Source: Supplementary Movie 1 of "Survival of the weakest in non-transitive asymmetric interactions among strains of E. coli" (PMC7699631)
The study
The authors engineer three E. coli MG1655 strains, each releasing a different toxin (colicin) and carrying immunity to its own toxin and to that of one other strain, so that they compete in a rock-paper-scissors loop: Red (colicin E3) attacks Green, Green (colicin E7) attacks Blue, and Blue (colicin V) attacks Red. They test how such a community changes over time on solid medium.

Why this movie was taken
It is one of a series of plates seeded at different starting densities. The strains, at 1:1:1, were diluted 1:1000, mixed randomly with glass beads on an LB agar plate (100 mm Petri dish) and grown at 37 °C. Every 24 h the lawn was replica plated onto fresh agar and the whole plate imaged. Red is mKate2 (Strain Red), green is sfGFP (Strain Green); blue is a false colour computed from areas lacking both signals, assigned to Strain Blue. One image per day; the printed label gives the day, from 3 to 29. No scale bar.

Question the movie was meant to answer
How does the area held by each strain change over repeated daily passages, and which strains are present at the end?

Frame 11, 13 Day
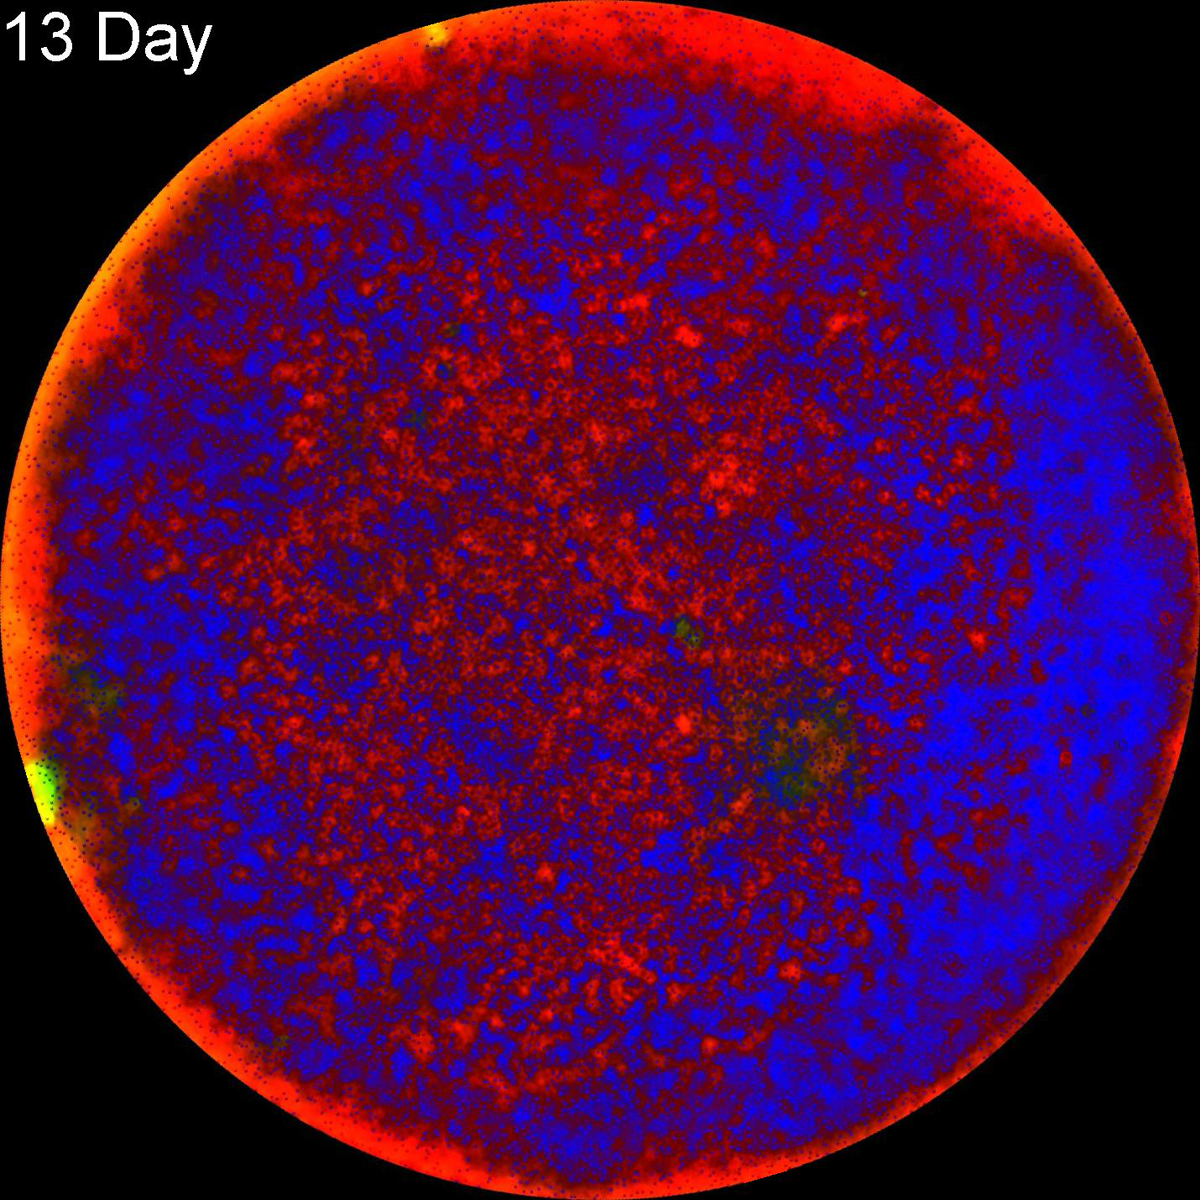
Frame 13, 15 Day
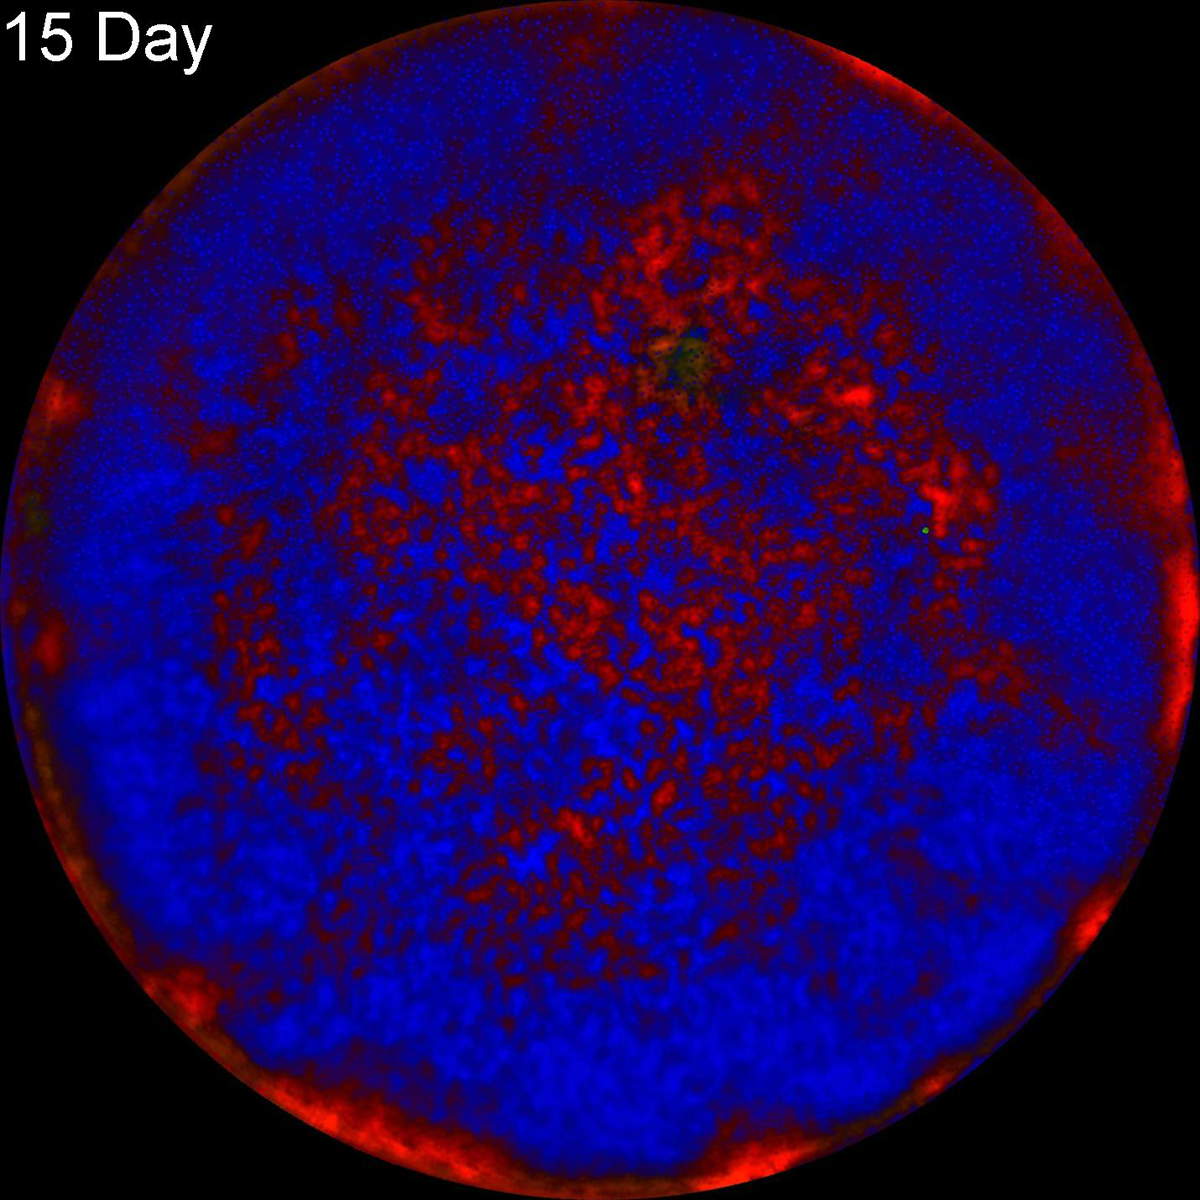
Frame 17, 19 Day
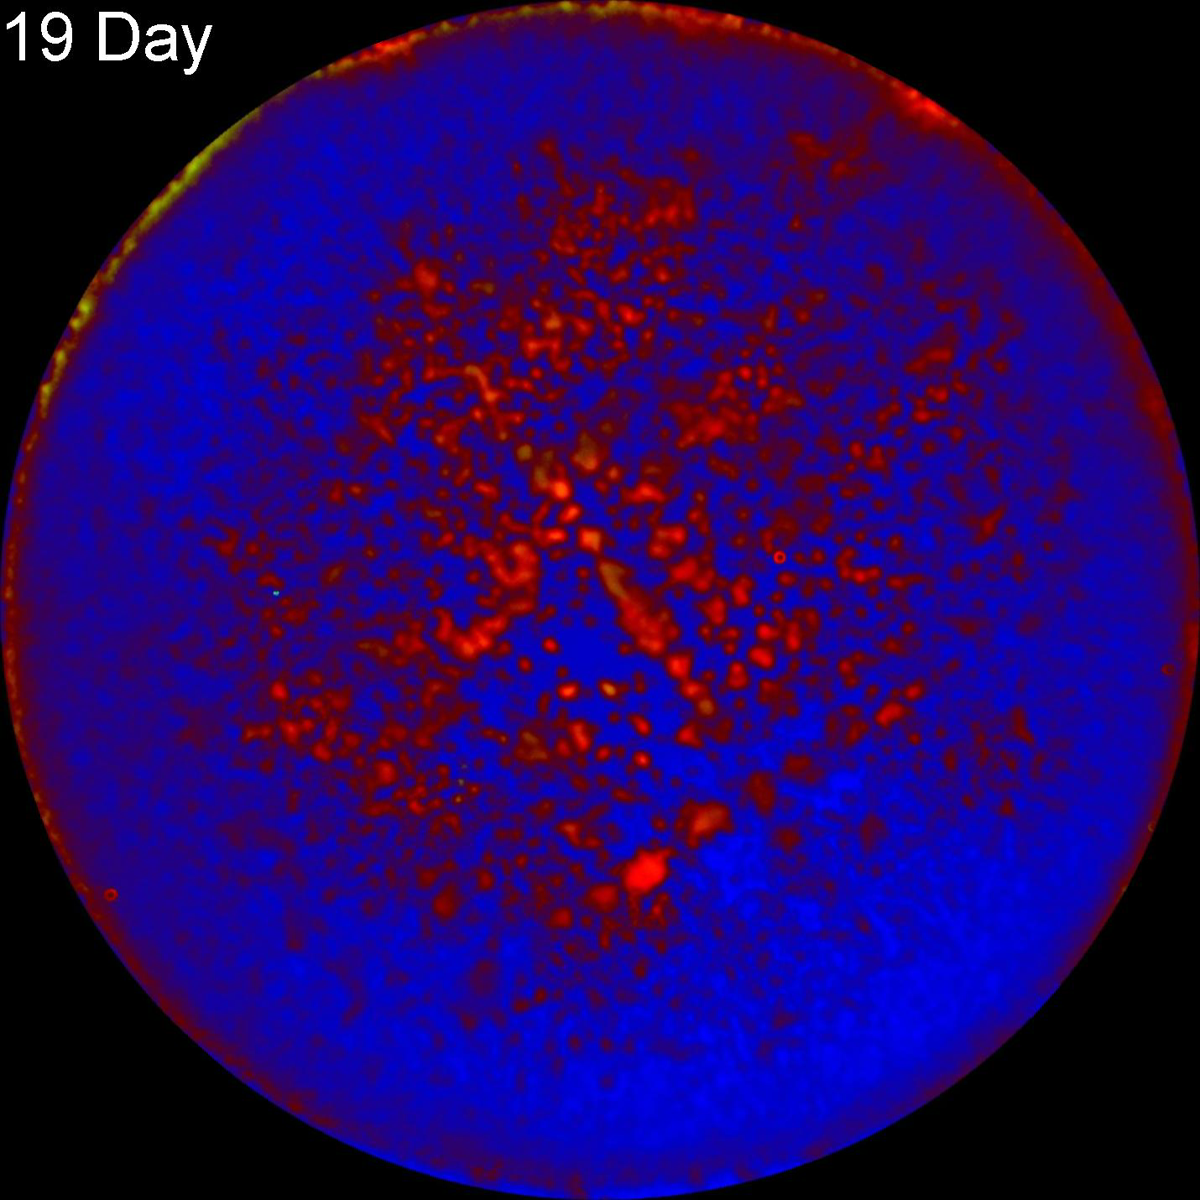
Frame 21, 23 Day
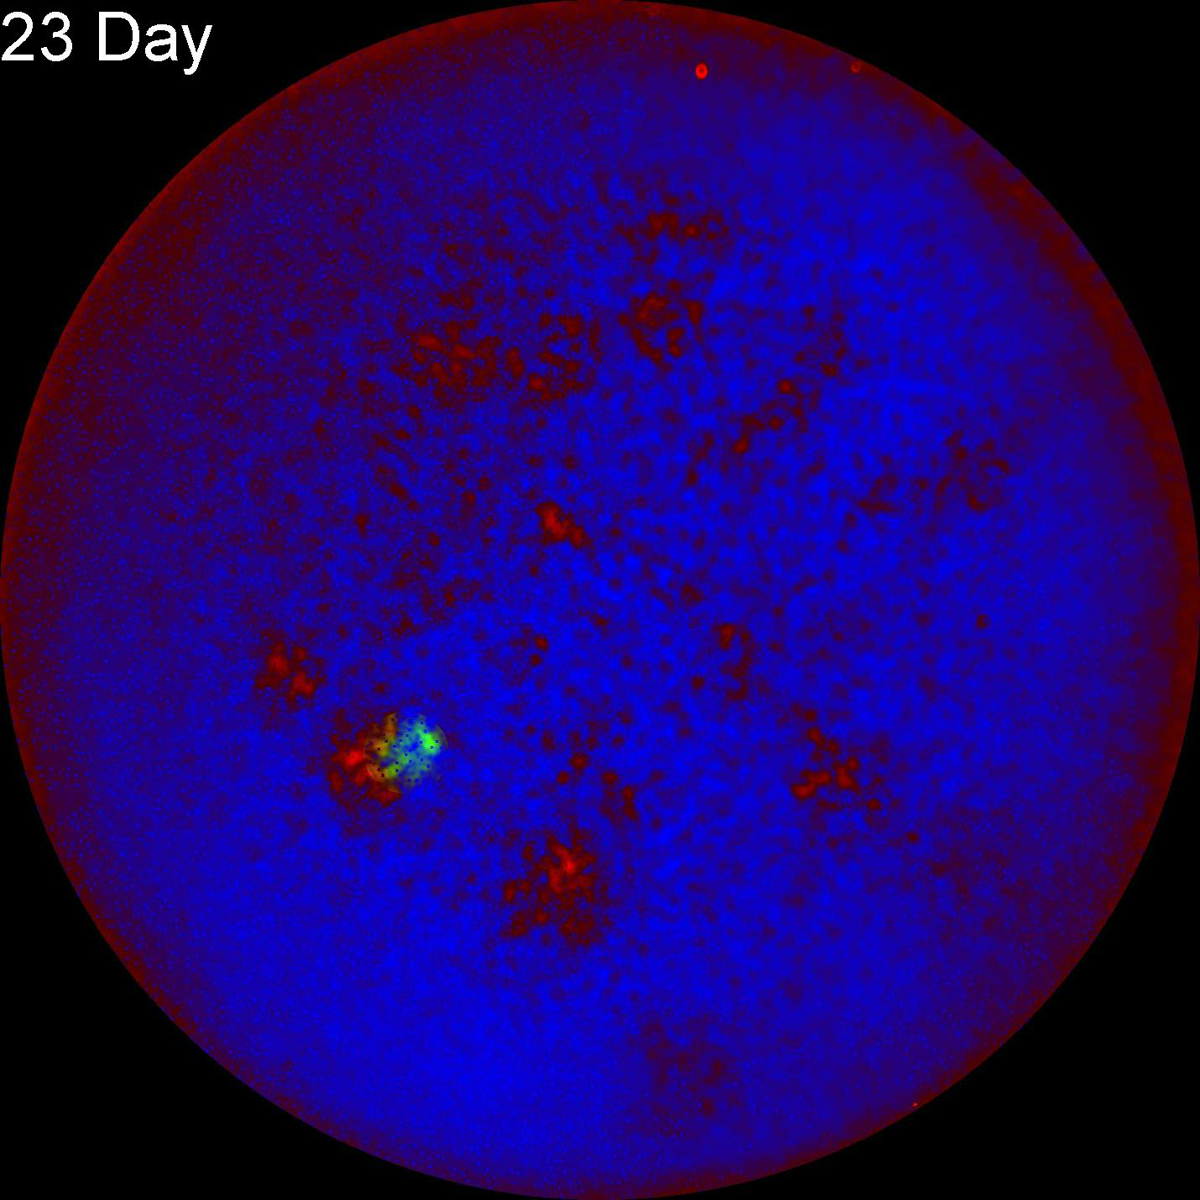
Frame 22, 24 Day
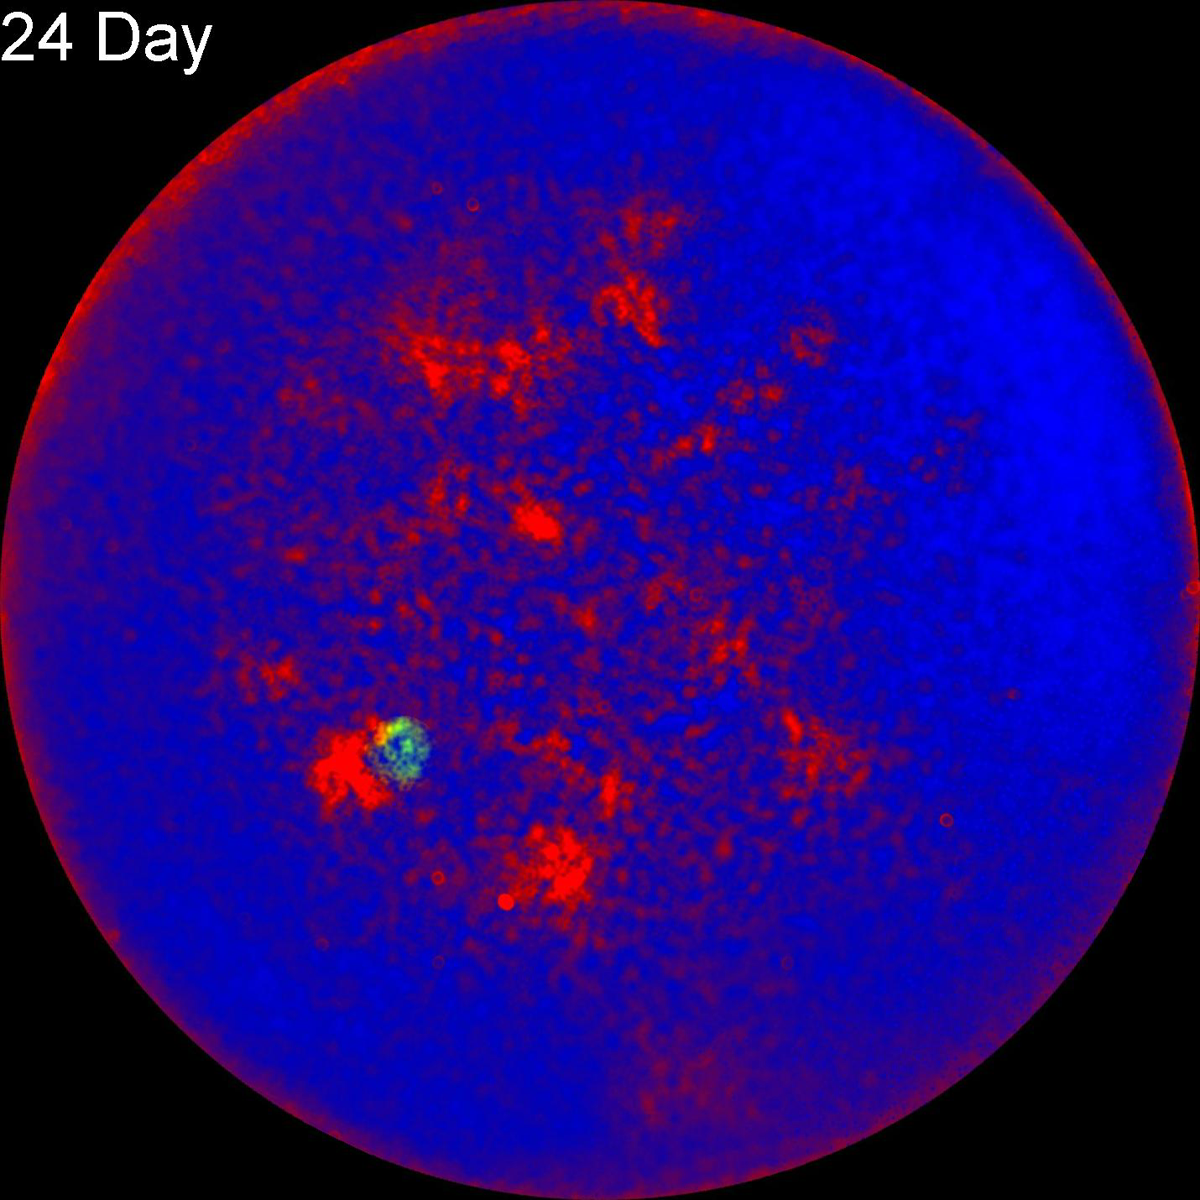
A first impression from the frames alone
Strain Green re-emerges after about nine days without a clear patch and keeps growing beside its own killer. Frames: Green is visible there up to day 11. Only faint points mark the site at days 16 and 19. A patch appears at day 20, persists through every later plate, and is clearly larger by day 27 although dense Red touches it. The same Red strain had removed nearly all Green within about ten days. Established knowledge: colicins E3 and E7 both enter through BtuB, helped by OmpF and Tol, so one receptor or translocation mutation can block E3. Green also keeps immunity to its own toxin and to Blue's. Inference: the survivors may be E3-resistant mutants selected during Red's sweep, or tolerant or non-growing cells protected until Red thinned. Simple delayed regrowth does not explain why Red no longer displaces Green.

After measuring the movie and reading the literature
A near-lost Green island survives and regrows
On one of one plates the Green patch of days 20-29 is real, but because plates were rotated between days it lies on different ground than it seems, Green probably persisted there as specks, and the paper already explains it as survivors growing into Blue.

Two things come first. The test that would decide resistance, E3 sensitivity of Green cells from the late plates, cannot be run here. And the experiment is one plate, done once.

On that plate a single Green patch is present on all ten days from 20 to 29, and grows from about 500 px to 4000 px by day 27 with dense Red beside it. Days 28 and 29 are less clear.

The first reader placed it on the ground of an earlier island by screen position. This fails: plates turn by 34 to 174 degrees between consecutive images from day 14 to 20, and the uncorrected position holds no more Green than chance. After registration the site carries an island on days 3-7, remnants on days 8-11, and Green again on days 16 and 19. Evidence against unbroken persistence is as follows. Five of the eight plates from day 12 to 19 are at chance; three of fifteen skip links fail; and without choosing days, 1-6% of random sites do as well over days 10-19, up to 9% over days 12-19. I call local persistence likely, not shown. A nine-day absence is not supported.

The best explanation is unmutated survival. Blue has replaced most Red by then, and Green kills Blue. In the authors' coexistence run, strains do not evolve, yet Green falls to 0.13% and returns to 11% as a Red-Green pair in Blue. Against this, the run at the measured toxin strengths loses Green altogether, coexistence is a minority outcome near those values (Fig. 4a), and in the other long plate movie Green did not return.

Resistance remains possible. Red had earlier erased islands within days, while from day 20 to 27 Green's Red-facing edge shows no net retreat. The edge scatters by about 17 px and Red was sparse, so this is weak.

The paper reports the result: a small patch of Green survived Red's attack, invaded Blue, and was invaded by Red; Fig. 2c and Supplementary Fig. 2 plot and show it. It does not mention the plates without visible Green. Its day-12 close-up may mark a different island. Spatial refuges from colicins are known (PMC7870943). What is left as new is a correction about orientation and a tentative origin, so I score it low.

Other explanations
1) E3-resistant or tolerant Green (0.12). For: left (Red-facing) 2nd-percentile edge of Green is at x 344, 331, 347, 335, 348, 338, 339, 331 on days 20-27, no net retreat, while area grows; earlier Red erased an island from 8805 px (day 7) to 1486 (day 12) and none detected on day 13; Red alone clears Green by day 5 in paired grids (text; Fig. 2e). Against: edge scatter of about 17 px is as large as any small advance; Red is far sparser late; a trait-fixed model gives the same picture. Untested.
2) Contamination or arrival from elsewhere (0.08). For: no Green detected on 5 of 8 gap plates; single-plate bright spots occur (day 18; it maps to (472,312), not the patch). Against: traced signal on days 16 and 19.
3) Non-growing tolerant survivors (0.05). Against: repeated replica transfer should dilute them (inference).
4) Display or optical artefact for days 20-29: rejected, 10 of 10 plates and moves with registered Red texture to day 27.

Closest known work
Nearest: PMC7699631, the source (opened): same patch, same survival-and-invasion account, and a model. Next: PMC7870943 (opened at passages): printed E. coli colicin strains; weaker strains, including E7 beside E2, persist side by side because cells nearest the producer absorb toxin. Same refuge idea; differs in no passaging, no E3, no regrowth. PMC10024984 (opened at passages): three-strain flow reactors with a built-in btuB resistant strain. PMC4161892 and PMC3050690 (abstract openings only). Left as new: only the orientation correction and the tentative traced origin.

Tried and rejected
Corrections to my first version: the traced day-14 site is 136 px, not 250 px, from the day-20 position; continuity was overstated by using chosen days. Day-12 islands as source map to (545,323), (618,264), (669,641) on day 20, all about 300 px or more from the patch. Day-18 spot rejected as seed. First reader's uncorrected site: no better than chance (0.36-0.64). Registration to days 28-29 is poor (0.11-0.29), so unused for the edge. Red shielding by Green: the neighbouring Red cluster is strongest of six on days 26-27 (2.5, 4.0 MAD) but not on days 20, 21, 24, 25; not claimed. A check returned no output and was rerun as checks.

